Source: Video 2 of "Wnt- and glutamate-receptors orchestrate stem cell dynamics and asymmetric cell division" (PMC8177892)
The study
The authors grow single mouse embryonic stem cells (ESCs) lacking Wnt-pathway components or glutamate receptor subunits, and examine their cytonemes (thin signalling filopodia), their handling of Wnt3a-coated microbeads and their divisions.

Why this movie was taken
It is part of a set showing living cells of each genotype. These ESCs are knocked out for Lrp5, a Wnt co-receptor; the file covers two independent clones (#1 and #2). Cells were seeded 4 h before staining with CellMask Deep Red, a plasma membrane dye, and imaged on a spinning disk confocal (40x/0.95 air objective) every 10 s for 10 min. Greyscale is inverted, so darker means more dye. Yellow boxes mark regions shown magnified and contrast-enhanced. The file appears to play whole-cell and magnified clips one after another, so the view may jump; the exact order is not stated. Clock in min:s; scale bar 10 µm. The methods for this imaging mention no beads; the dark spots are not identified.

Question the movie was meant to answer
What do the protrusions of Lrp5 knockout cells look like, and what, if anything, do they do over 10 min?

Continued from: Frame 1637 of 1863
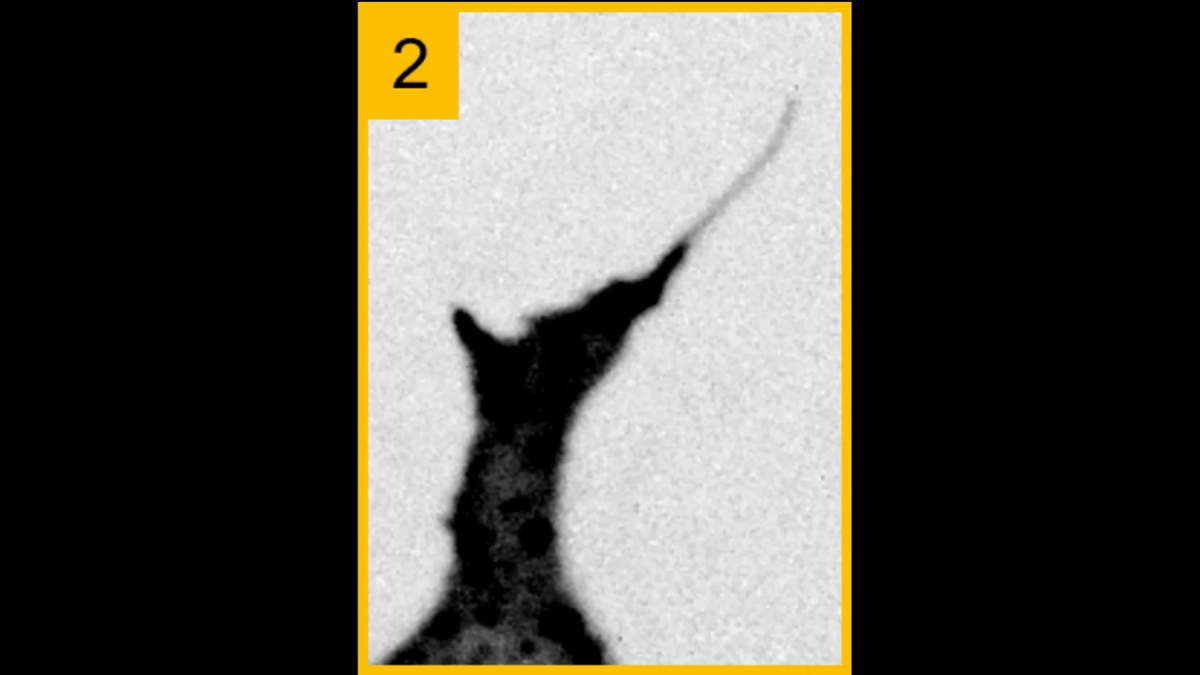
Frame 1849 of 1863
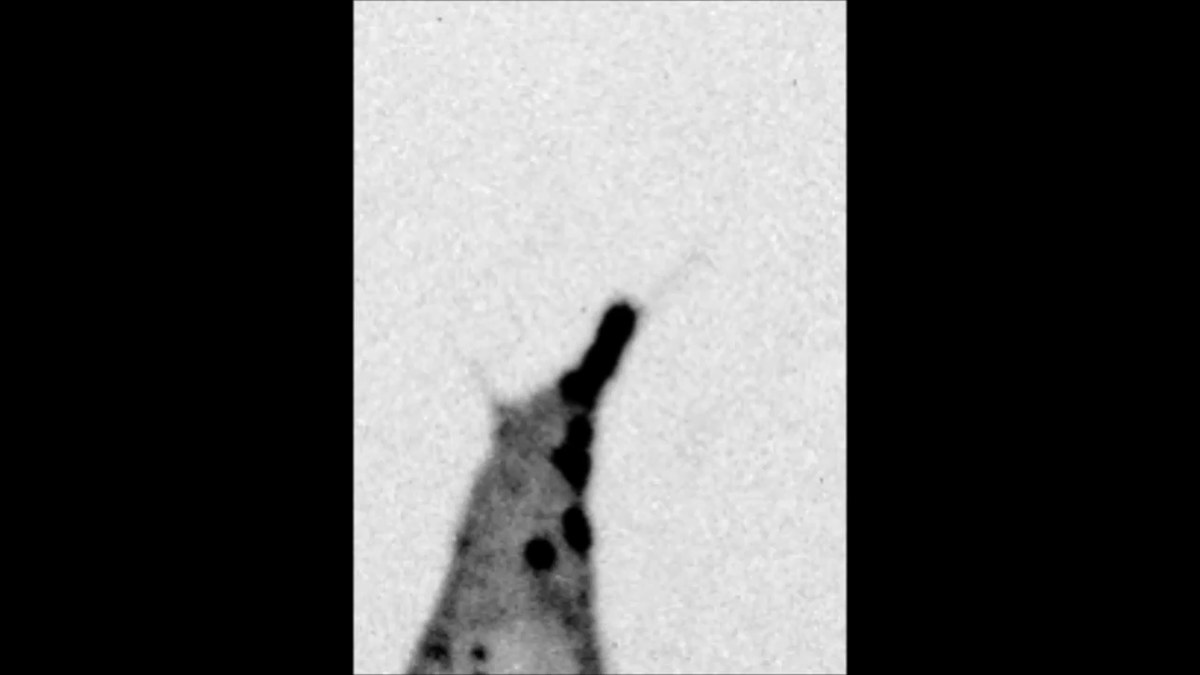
The second Lrp5 knockout cell first pushes membrane out along its long prong, then draws the arm back. In the first two minutes the dense part advances 2–3 µm into the thread; it then recedes about 7 µm, ending 4–5 µm short of where it began as a blunt club. The prong necks off an end bulb at about 1:50 and again near 3:20, and each time fills in again within about half a minute, so this necking is reversible.

The thread shortens from about 10 to 4 µm by 2:00, partly because the dense part fills its base, regrows to roughly 9 µm by 2:40, then falls to 4–5 µm by 6:00, curving and straightening meanwhile. During regrowth its tip moves outward farther than its base recedes, which favours a filopodium, though focus and dimming affect its visible length.

The stub thins into a faint thread. Its outer end stays nearly fixed while the corner recedes, as expected of an anchored retraction fibre.

The dark mass resolves into separate 1–2 µm bodies, which then largely clear from the stub side and line up behind the club. Overall paling could be bleaching or thinning, but this rearrangement suggests endosomes redistributing, perhaps along microtubules. Neither thread visibly captures a target, so dynamic protrusion persists without Lrp5 while signalling remains untested.

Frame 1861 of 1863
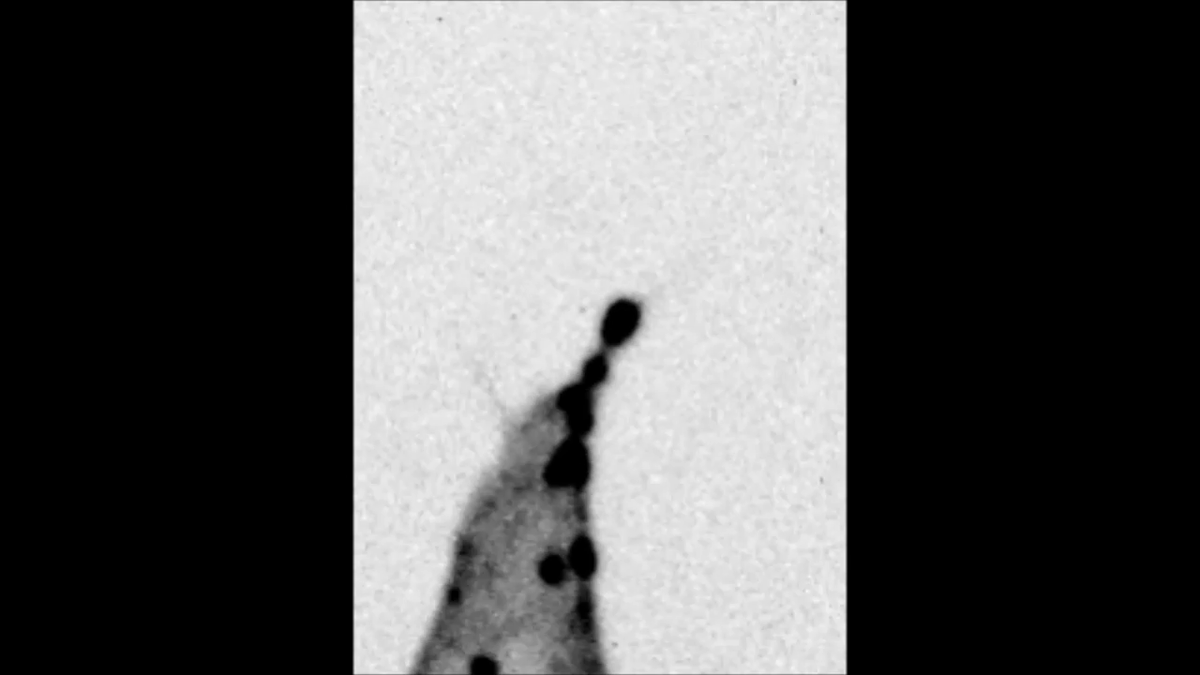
The Lrp5 knockout cell thins its long prong into a string of beads within about 40 s while the tip holds its place. What was a continuous dense club about 5 µm long first narrows near its middle, then leaves an end bulb about 2 µm wide, joined by thin necks to a smaller bead and to dense bodies at the prong's base. This goes further than the two earlier neckings of the same prong, which filled in again, so it need not be the start of a permanent collapse. Cytoplasm may be draining back from a tip still held by adhesion, leaving the membrane tight around large endosomes; pearling of the membrane tube itself could look the same, and nothing here reports actin or tension. The thread beyond the bulb fades almost completely, through retraction, dimming or loss of focus.

The stub corner recedes about another 1 µm while the outer end of its thread barely moves, further supporting a retraction fibre. Two round bodies in the arm touch and separate without fusing. No target is captured, so the record ends with the stub side of this arm still withdrawing and signalling untested.

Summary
ESCs push out thin actin-supported membrane threads and broader sheets, then withdraw them; CellMask reports the membrane but not actin or Wnt receptors. Both Lrp5 knockout cells do this within 10 min, from tapered arms that may themselves be large cytonemes.

The clone #1 cell starts bipolar with a nearly smooth flank (0:00). That flank grows a spike of about 5 µm by 0:50, takes it back by 1:20, carries a protrusion of 6–7 µm at 5:00 and two of about 15 and 10 µm by 7:40, then remodels them into lobes. Its lower tip sweeps a 10 µm thread before 2:20. Its upper tip fans out, then leaves a swinging process of about 13–15 µm, against 5 µm at first. A dye-rich round body touches or nearly touches the upper arm between about 3:10 and 5:00.

The clone #2 cell has threads by 0:10. Its side thread bends by 0:50, shortens to about 3 µm by 3:20, regrows at a new angle by 4:30, gives way to a spiked fan from about 6:10, and one thread remains by 7:40. The lower thread, about 9 µm long at 1:40, swings from one side to the other and is gone by 2:30. The upper arm's prong advances, then retracts, ending beaded. Endosome-like bodies shift throughout.

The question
The movie partly answers it. Fine protrusions without Lrp5 are mostly straight or curved threads about 5–15 µm long, along with spindle-shaped processes, lobes and spiked fans. They grow, bend, sweep, shorten and regrow, as the magnified views show for clone #1 (frames 713, 725, 985, 997) and clone #2 (1589, 1849), with whole-cell support at 457 and 1273. Not all threads behave alike: one on the clone #2 stub looks like an anchored retraction fibre (1849, 1861).

The wild-type cell in the companion movie makes similar threads (one about 13 µm), sheets and dense arms, so nothing seen here is obviously peculiar to Lrp5 loss. Earlier counts found about four cytonemes per Lrp5 knockout ESC, only marginally shorter than wild type, and no need for Lrp5 in recruiting Wnt3a beads (PMC7132109). One cell per clone cannot test lengths or rates.

What the protrusions do for signalling is not answered. A faint thread seems to reach the round body once (3:47), but the body is unidentified and leaves; no lasting capture is seen and no Wnt source is identified.

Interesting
1. The prong of clone #2 becomes a string of beads at the end (frame 1861), after necking and refilling at about 1:50 and 3:20. A beaded arm also occurs in the wild-type cell, so Lrp5 loss is not needed for it. Cytoplasm may be draining around large endosomes, or the membrane tube may be pearling. The beading is clear; its cause is uncertain. Imaging actin with a membrane and endosome marker, and lowering contractility with blebbistatin, could separate these.

2. Threads and sheets replace one another at the same sites in both cells (985, 997, 1589), and the clone #1 flank reuses one site after a first spike has retracted. Bundled and branched actin may interconvert there, perhaps sharing a pool. I am moderately confident, since focus could mimic some changes. LifeAct imaging in z-stacks with Arp2/3 (CK-666) or formin (SMIFH2) inhibition would test it.

3. Both cells carry a large CellMask-rich cluster that breaks into mobile bodies (997, 1273, 1849). A similar mass and scattered bodies are present in the companion wild-type and Lrp6 knockout cells, so it is probably dye-labelled endosomes common to these cultures rather than an effect of Lrp5 loss. Rab5, Rab7 and LAMP1 markers would test its identity.

